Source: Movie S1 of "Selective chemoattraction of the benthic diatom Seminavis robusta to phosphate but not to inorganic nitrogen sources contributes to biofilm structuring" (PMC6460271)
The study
The authors starve cultures of this gliding, single-celled diatom of silicate, phosphate or nitrogen, follow growth and recovery, and film the cells in the presence of beads loaded with the missing nutrient to test whether and how they respond.

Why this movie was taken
It is the phosphate test. Cells of strain PONTON36 (about 24 µm long) were kept in phosphate-free medium for 5 days, then given aluminium oxide beads (nominally 63–200 µm) loaded with phosphate (dP, about 0.72 nmol per bead), which is released into the surrounding water. Beads prepared with water only were the control, shown in a separate movie. Single panel, with the bead near the middle, labelled "dP-loaded bead". Cells appear bright on a dark background; no added dye or marker is mentioned, and the imaging contrast is not stated. The printed clock is min:s and runs from 00:00 to 60:00, so about 10 s per frame over 361 frames. Scale bar 100 µm.

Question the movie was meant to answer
Do the position, number and movement of the starved cells around the bead change during the hour, and if so, where and when?

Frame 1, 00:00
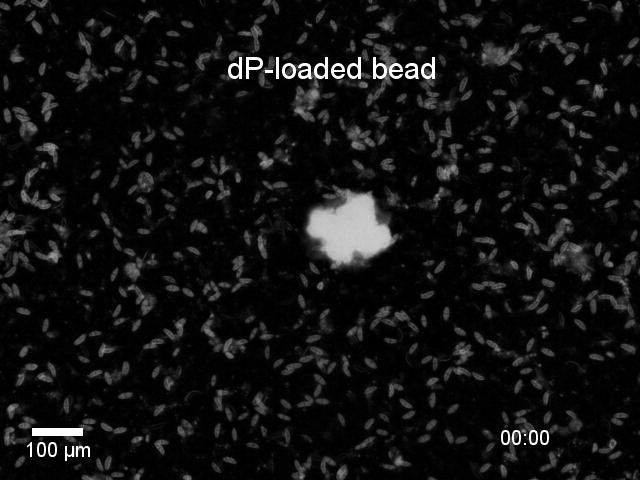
*Seminavis robusta* is a raphid pennate diatom that lives on surfaces. Each cell sits in a boat-shaped silica case and glides along its long axis; in raphid diatoms generally, mucilage strands secreted through a slit, the raphe, grip the substrate and are thought to be pulled by actin and myosin. Such cells often reverse, so they can bias their travel by changing speed or how often they turn back.

Phosphate is needed for nucleic acids, phospholipids and ATP, and after five days without it these cells are probably drawing on internal stores, with high-affinity uptake raised. The bead, roughly 160 µm across here, should release phosphate that diffuses about 100 µm within several seconds and several hundred µm within minutes, creating a gradient. The test is whether hungry cells sense it and gather at the source.

At the start they have not. Hundreds of cells lie over the substrate singly, in pairs and in small clumps with hazy material, probably mucilage or debris, pointing in all directions. Only a few touch the bead, and the ground beside and beneath it is rather sparse, perhaps because placing the bead disturbed the cells. One frame cannot show who is moving, so this is the baseline for any later accumulation.

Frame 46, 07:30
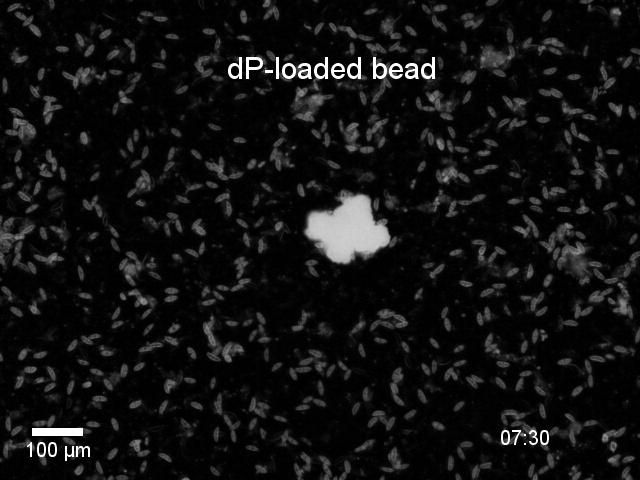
The starved cells are falling still rather than gathering at the phosphate source. At the start about a third changed place within 10 s; by about 04:30 only one in eight did, and by 07:30 about one in nine. The quieting covers the whole view, so by 07:30 most cells keep their position and heading from one 10 s step to the next, and only a few still glide. Pairs beside the bead broke up in the first two to three minutes, before the field settled.

A pause like this is probably a reaction to handling or to the microscope light. Nothing here ties it to phosphate, and cells beside a water-only bead also quieted, though less deeply and later.

A few cells touch the bead's edge and the ground below it remains sparse. Freely released phosphate should have spread across much of the field by now, but cells that are not gliding cannot reveal attraction. Absence of gathering therefore says little about whether they sense phosphate, and alumina, which binds phosphate, may also be releasing it gradually.

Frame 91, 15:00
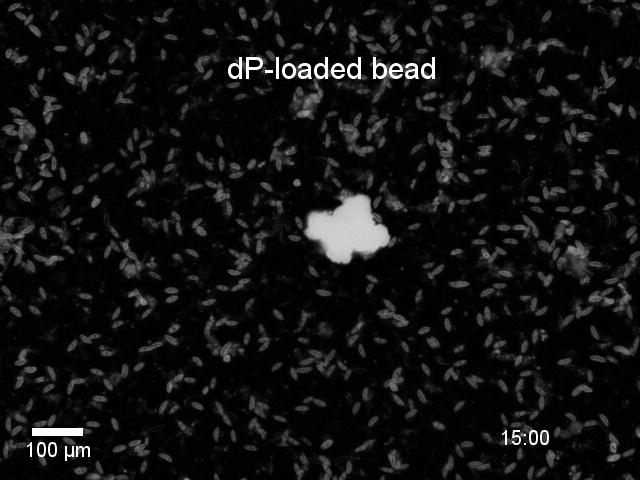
The starved cells are starting to glide again, first around the phosphate source. Until about 10:00 the field was nearly still, with about one cell in nine changing place per 10 s. From about 13:00 cells within 100 µm of the bead restarted; by 15:00 roughly half of those 50-100 µm away move in 10 s, against about a quarter at 100-150 µm and a fifth or fewer over most of the ground beyond. Phosphate reaching the nearest cells first would give this order, although few cells lie so close and some of the movers are new arrivals.

The cover of cells within 100 µm has begun to rise above its level at 07:30, and a few now lie below the bead where there were almost none. No ring has formed.

Farther out, a rosette and several pairs kept their places. To the left of the bead, one small cluster dispersed by about 10:00 and another assembled by 15:00, so clumping is reversible and not tied to the source. Near the bead, a cell lifted onto its end at 11:30 and has stood there since as a bright, rounded profile.

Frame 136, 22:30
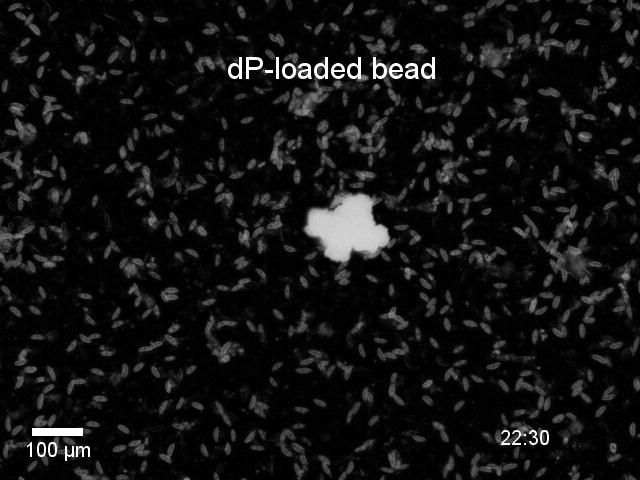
The starved cells are gathering around the phosphate source while motility spreads outward from it. Between 16:00 and 20:00 about six in ten cells within 100 µm of the bead changed place every 10 s, against four in ten at 100-150 µm and a quarter farther out; by 22:30 the outer cells are waking too. Cell cover within 100 µm of the bead rose steadily, nearly doubling its early level by 18:00 and reaching about two and a half times by 22:30. It rose above, below and on both sides, so refilling of the bare ground below cannot be the whole explanation.

Turnover at the edge argues against trapping in mucilage, and the high share of moving cells argues against cells simply stopping in raised phosphate. Tracked glides near the bead run at about 3 µm/s, no slower than elsewhere. Cells probably turn back less while heading inward or more while heading outward, as this species does in silicate gradients, where inward runs persist longer without turning toward the source [PMC4742965].

The upended cell near the bead lay flat again by 17:00 and stayed in place. Farther out, many cells and clumps still kept their positions.

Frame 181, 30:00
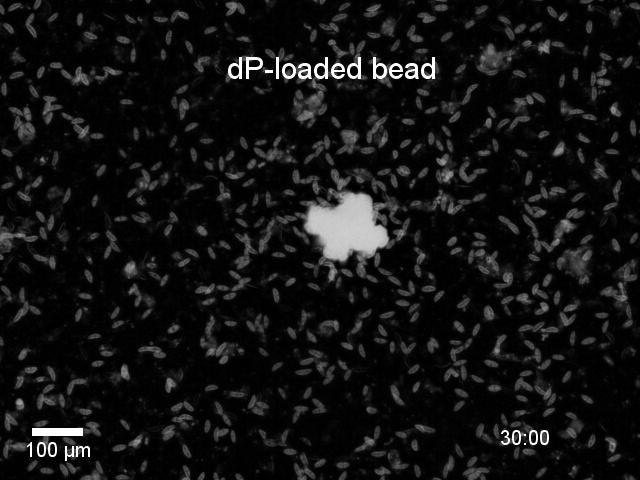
The starved cells are now gathering around the phosphate source more convincingly, and gliding has resumed across the view. By 30:00 about eight in ten cells within 100 µm of the bead change place in 10 s, and about half of those farther out. Cells collected at the bead's upper margin at about 23:40 to 25:00, then along its lower edge by 26:20 to 27:30. Cell cover within 100 µm is now about four times its level at 07:30 and has risen on every side, so attraction or retention is the better reading.

The gathering remains dynamic: a small knot at the bead's right tip at 28:40 had mostly loosened by 30:00. Cells near the bead glide as fast as those farther out, so slowing is not what holds them. Tracked steps beyond 100 µm are only slightly more often inward than outward, about 54%, which fits many reversals with a weak inward bias. The clump just above the bead shed several cells, so mucilage-held cells can join the moving pool.

This species also gathers at silicate-loaded beads [PMC4742965]. Starved cells beside a water-only bead showed no comparable gathering over the same half hour, which supports phosphate as the cause.

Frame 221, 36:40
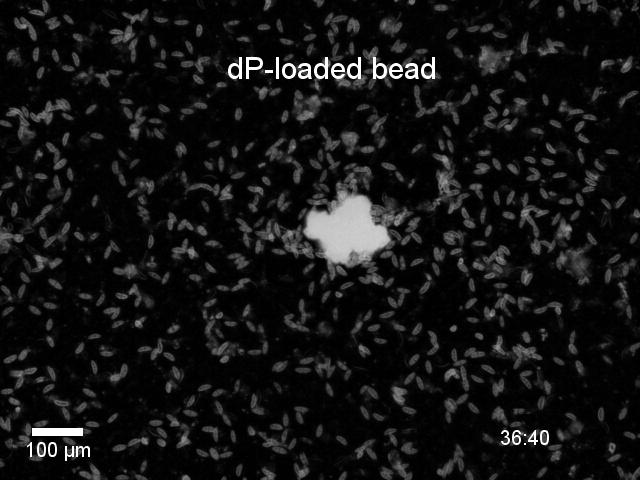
The starved cells are now packing against the phosphate source itself, so the gathering has tightened from a loose surrounding zone to contact with the bead. This was not steady: at 32:10 much of the upper margin was still thinly occupied. From 33:20 cells built up on the upper left shoulder, and by 36:40 overlapping groups fill the upper right recess, line the left side and crowd the lower edge, where some overlap the bead's outline.

Groups at several points shift and re-form, yet cell cover within 100 µm has grown by about a quarter since 30:00, to roughly five times its early level. Near the bead most cells still change place every 10 s and tracked glides are no slower than elsewhere, so cells probably stay by turning back rather than by slowing. Uptake there could begin refilling their stores, and mucilage laid down by the crowd may add to retention.

Beyond 100 µm, tracked steps run inward about 55% of the time, against an even split beside a water-only bead. That bias is too weak to see in single cells, but it can bring cells in. A clump upper right of the bead also gained cells, so some clustering is independent of contact with the source.

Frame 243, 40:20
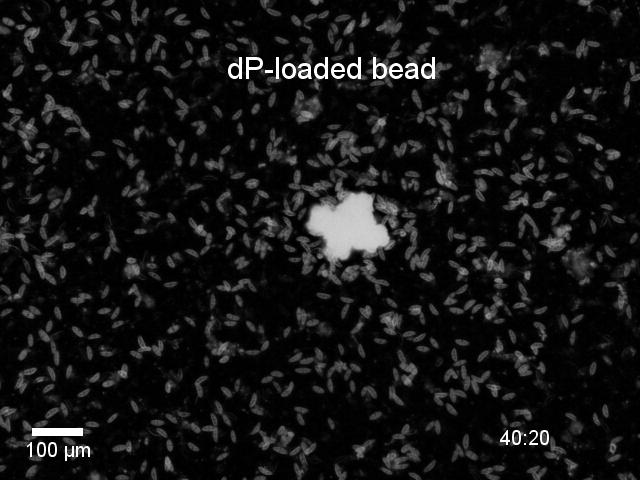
The starved cells are keeping up the gathering around the phosphate source, but by turnover rather than by sticking. The upper left shoulder thickened at 37:20 and again near 39:40, the lower left edge filled around 38:30 and the lower edge around 39:10. By 40:20 the upper right recess is still packed, while the lower notch, where cells overlapped the bead at 36:40, has thinned. Tight contact is therefore short-lived at any one spot.

Cell cover within 100 µm is only slightly above 36:40, spread more evenly as a loose crowd on all sides. Cover between 100 and 300 µm has risen a little too, so cells are still coming in from farther away. About four in five cells near the bead change place every 10 s, so those leaving contact probably remain nearby because they turn back, though crowding at the surface could also displace them.

Clumping continues elsewhere: a group above the bead gained cells and another formed more than 100 µm below it, so mucilage or cell-cell contact probably still contributes to local aggregation.

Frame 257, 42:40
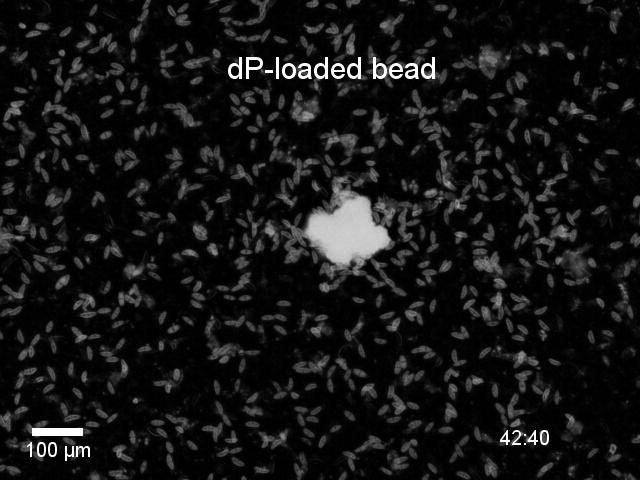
The starved cells are still holding a crowd around the phosphate source while changing places within it. The upper margin, loosely occupied at 40:20, thickened from about 41:30 and carries an overlapping group by 42:20 to 42:40. The upper right recess has loosened a little, and the lower edge refilled by 41:10, so its clearing was brief. At 42:40 a short file of cells extends from this edge away from the bead; one view cannot show whether they are arriving or leaving.

The bead's outline also changes slightly by 42:40, especially below, mainly where cells overlap it. The bead itself is close to its early position and has turned by no more than a few degrees during these minutes. Gliding cells may rock it, since raphid diatoms can drag particles along the raphe.

The clump that had formed more than 100 µm below the bead dispersed within about a minute, whereas the crowd at the source persists. That contrast supports sustained attraction or retention near phosphate over chance clumping, without separating the two.

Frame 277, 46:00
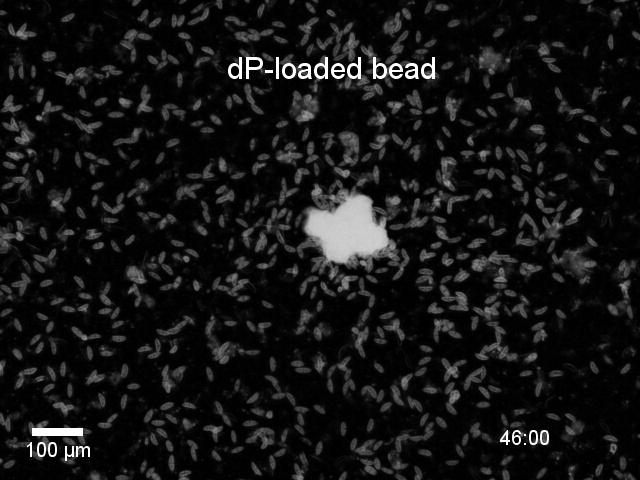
The starved cells are holding their crowd around the phosphate source, with the densest contact moving from one side of the bead to another. The file below the bead was already gone 10 s later, so it was a brief alignment rather than a lasting stream. Cells then fanned out against the lower edge at 44:20, many pointing roughly toward the bead, and by 45:30 a tight stack filled the right side and tip. Half a minute later much of that stack had gone, leaving contact heaviest at the lower right edge.

Loss of a whole stack within 30 s shows that many of these cells remain motile and are not glued down by mucilage. Those leaving probably turn back nearby, which would keep the loose crowd stocked; their glides are no slower than elsewhere.

The bead's lower and right outline keeps changing modestly, from overlapping cells and a rocking of a few degrees. Cell cover within 100 µm is about a tenth above 42:40, so arrivals still seem slightly ahead of departures, and cover out to about 300 µm has crept up since 36:40 as well.

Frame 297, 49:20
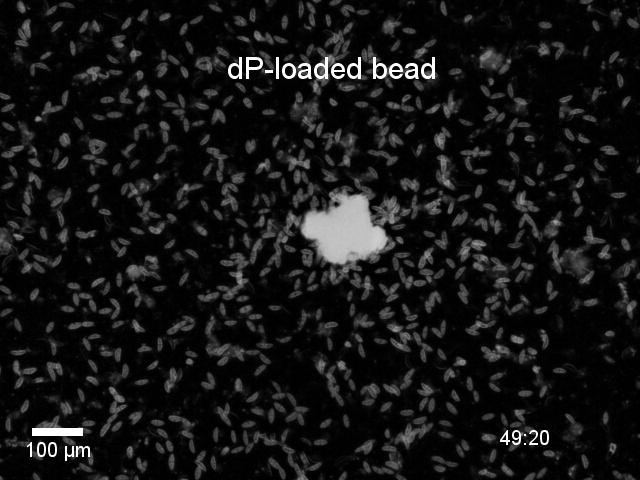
The starved cells are still holding their crowd at the phosphate source, and contact keeps moving around the bead. Cells had built up on the upper left shoulder and in the upper right recess by 47:10, then overlapped the lower edge around 47:40 and again near 48:50. By 49:20 that edge had thinned, and a tight, fan-like group sits just off the upper right recess. Nearby numbers look similar to 46:00, so the balance of arrivals and departures seems to persist, with no sign yet that cells have taken up enough phosphate to lose interest.

The clump above the bead shed cells and left mostly haze, probably mucilage. Beside it, cells lined up in a wavy file at 48:10, and an arched file stood farther right at 48:50; neither lasted to 49:20. Cells may briefly follow one another's mucilage trails, though chance alignment is possible, and neither file clearly fed the bead.

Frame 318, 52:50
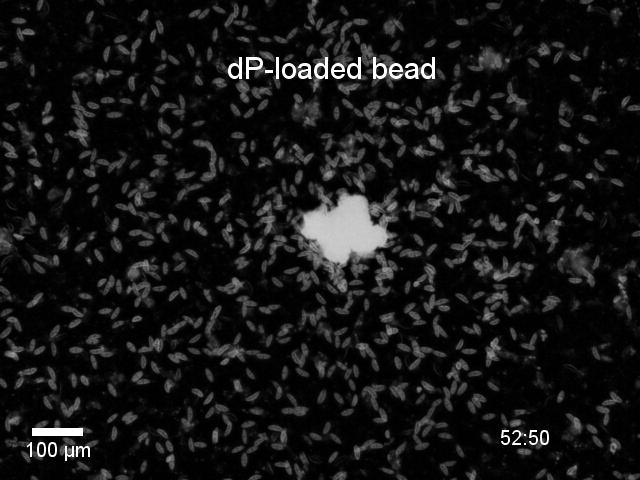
The starved cells are still crowding the phosphate source, and the main contact has moved from its upper right to its underside. The fan-like group off the upper right recess loosened by 50:30. Cells then packed the lower right edge until about 51:00, and an overlapping knot formed beneath the bead's lower tip by 51:40. That knot remains at 52:50, so contact at one spot can outlast a minute. Mucilage, crowding or more frequent reversals could hold cells there.

A loose file linked the upper right recess to a nearby hazy clump at 52:20 but had broken up 30 s later, so it was not a lasting route.

The bead's lower outline looks more pointed from about 51:40, but the bead beneath the moving cells lies within a degree or so of its early orientation, so the point is probably mostly overlapping cells. Cell cover within 100 µm has risen by about another tenth since 49:20, mainly 50-100 µm out, so the crowd is still thickening as well as turning over. Wavy files far to the left show that cells still align away from the source.

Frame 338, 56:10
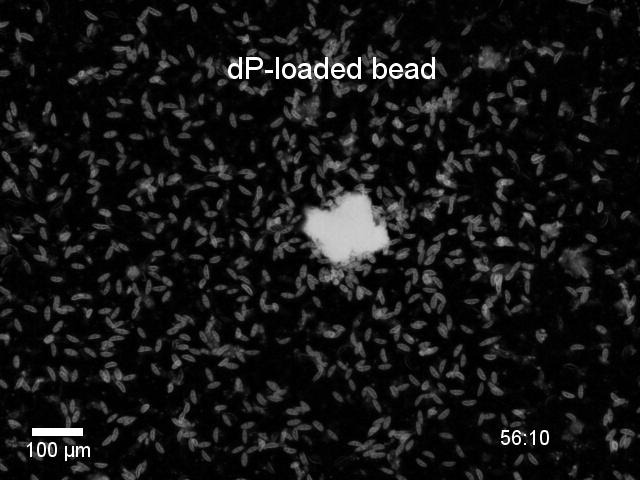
The starved cells are still crowding the phosphate source, and contact around it keeps changing within tens of seconds. The knot under the lower tip had opened into a looser fan by 53:20. Cells then stacked against the left tip at 54:00 to 54:30, and by 55:40 many lay side by side in an arc just below the bead. Half a minute later that arc had given way to an overlapping knot beneath the bead, with another group in the upper right recess.

About three in four cells near the bead still change place every 10 s, at undiminished gliding speed, so the crowd probably persists because cells turn back, while its members rearrange; crowding and mucilage may shape the arcs and knots. Nearby cover is about level with 52:50, and there is no sign of dispersal.

The pointed lower outline was already blunter by 53:20, as expected if overlapping cells had made it; the bead itself rocks by only a few degrees. A compact clump about 300 µm away, above and to the right, shows that some aggregation remains independent of the source.

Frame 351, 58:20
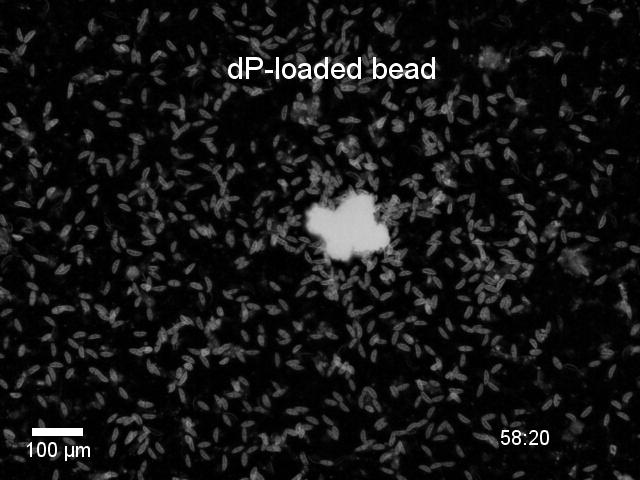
The starved cells are still crowding the phosphate source, but close contact has shifted from its underside to its upper side. The knot beneath the bead had opened by 56:50 into cells lying along the lower edge, with a short file trailing away. Cells gathered in the upper notch by 57:20, and at 58:20 they fill it and the upper right recess. The lower edge is now thinner in contact, yet a loose group remains within a few cell lengths below it.

Cells leaving contact therefore seem not to scatter at once, as expected if they turn back while moving away, although individuals cannot be followed through the crowd. They keep gliding at undiminished speed. Overall occupancy nearby shows no clear change.

The compact clump above and to the right had already broken up by 56:50, while a looser patch thickened roughly 300 µm to the lower right from about 58:00. Aggregation away from the bead still forms and dissolves, probably through mucilage or cell contact, whereas the crowd at the source persists.

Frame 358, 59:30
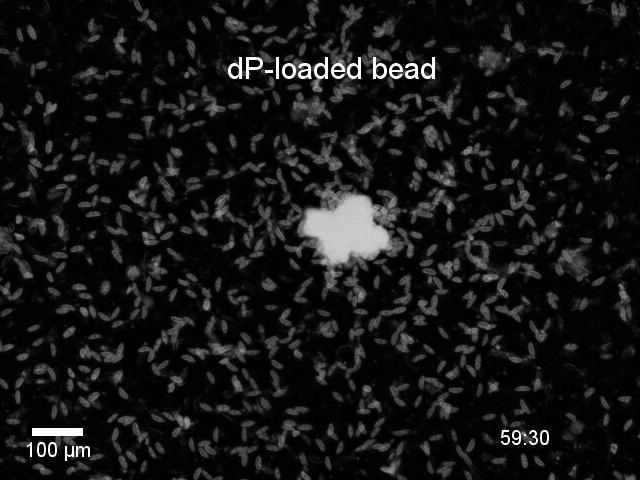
The starved cells end the hour still crowded around the phosphate source and still changing places within that crowd. Cells kept the upper notch occupied throughout, while others refilled the lower edge by 59:00, several lying end-on to it, so its thinning at 58:20 was brief. Many had left that edge by 59:30, when the upper notch and upper right recess still held overlapping cells.

Nearby occupancy shows no clear net change. Cells probably still turn back near the source, and nothing suggests that refilled stores have ended the response, although uptake is not measured here. The bead now lies turned by about 6° from its early position, so the jostling crowd has probably nudged it.

The patch roughly 300 µm to the lower right loosened within about a minute, and a small ring of cells lies near it at 59:30. Clumps there remain transient, while the crowd at the source has lasted over 20 minutes; starved cells around a water-only bead formed no such crowd, which favours phosphate as the cause.

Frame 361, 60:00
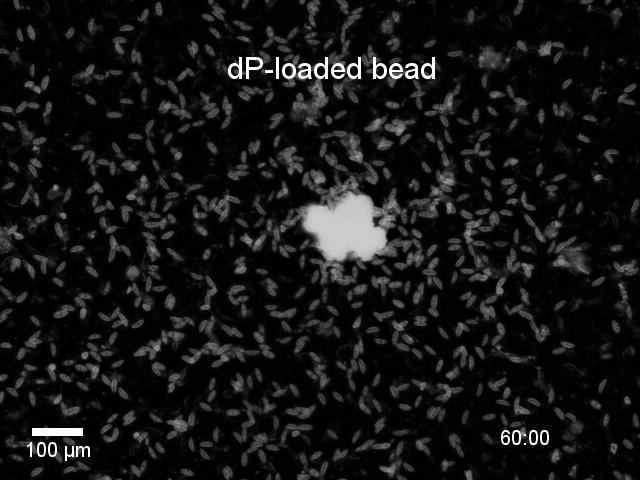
The starved cells finish the hour still gathered around the phosphate source, and contact is still turning over. Overlapping cells occupied the upper notch throughout these 30 s, while a knot formed under the lower left edge by 59:40 and cells spread along the lower right by 59:50. At 60:00 a loose band lies about a cell length below the bead, whose lower outline now shows a small notch, from rocking or from cells having moved off it. The small ring to the lower right has broken up.

Over the hour, cells first fell nearly still, then restarted near the bead from about 13 minutes. Enrichment within 100 µm began at about 14 to 15 minutes, reached close contact by about 37, and crept up afterwards to roughly six times its early level in cell cover. Gliding stayed fast near the bead, so cells probably detect phosphate or its uptake and turn back or persist inward rather than slow. Many cells remain dispersed farther out, so the gathering is partial. Beside a water-only bead nearby cover stayed low, so phosphate is the likely cause, with one movie of each and a smaller control bead.

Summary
*Seminavis robusta* glides on surfaces, in raphid diatoms generally by mucilage strands from the raphe, probably pulled by actin and myosin. Five days without phosphate probably leave cells drawing on stores and primed for uptake.

At 00:00 the cells were scattered, with few at the bead. They then fell nearly still: the share changing place in 10 s dropped from about a third to a ninth by 07:30 to 10:00. Gliding restarted first within 100 µm of the bead, from about 13:00, then at 100-150 µm, and beyond that mostly at 20 to 22 minutes. Cell cover within 100 µm rose from about 14:00, doubled by 20:00, was fourfold by 30:00 on every side, and by 36:40 cells packed against the surface. It then crept up to about sixfold, while contact shifted around the bead within tens of seconds.

Cells near the bead did not slow: most kept moving, at about 3 µm/s. Farther out, tracked steps at 22 to 47 minutes were inward about 54% of the time, against 51% beside a water-only bead. This fits a biased random walk, as in silicate gradients, where inward runs persist longer [PMC4742965].

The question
Yes: position, number and movement all change. Starved cells gather within about 100 µm of the bead from about 14 to 15 minutes, reach close contact by about 37 and stay to the end; compare 07:30, 22:30, 36:40 and 60:00. Movement first stops, then restarts near the bead and spreads outward. Many cells stay dispersed. Beside the water-only bead, cover within 100 µm stayed low, so phosphate is the likely cause. Those cells also quieted and recovered, later and without a clear order from the bead, so the pause itself is not a phosphate effect. One movie of each, and a smaller control bead, limit this.

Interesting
1. Motility restarted as a front moving out from the bead, over ten minutes later than free diffusion would need. Phosphate may revive resting cells, released slowly from alumina or acting slowly inside them. The order is fairly clear, though few cells lie close to the bead; the cause is a guess. Added silicate instead lowers the share of motile cells in this species [PMC4742965]. Add phosphate uniformly to resting cells, and track them beside fresh and pre-soaked beads.

2. Cell cover in the whole view rose by nearly half from about 12 to 60 minutes, strongly out to 300 µm and not beyond 400 µm, but stayed flat with the water-only bead. Cells probably arrive from beyond the view, so attraction may reach over 400 µm; release from clumps could add some. The rise is well supported, its source is not. Count cells in a wider field.

3. Several hazy patches, such as those above and to the right of the bead, held their places for the hour while cells joined and left nearby groups. They may be mucilage that slows passing cells. Their persistence is clear; composition and effect are guesses. Stain with lectin and compare residence times on stained and clean ground.

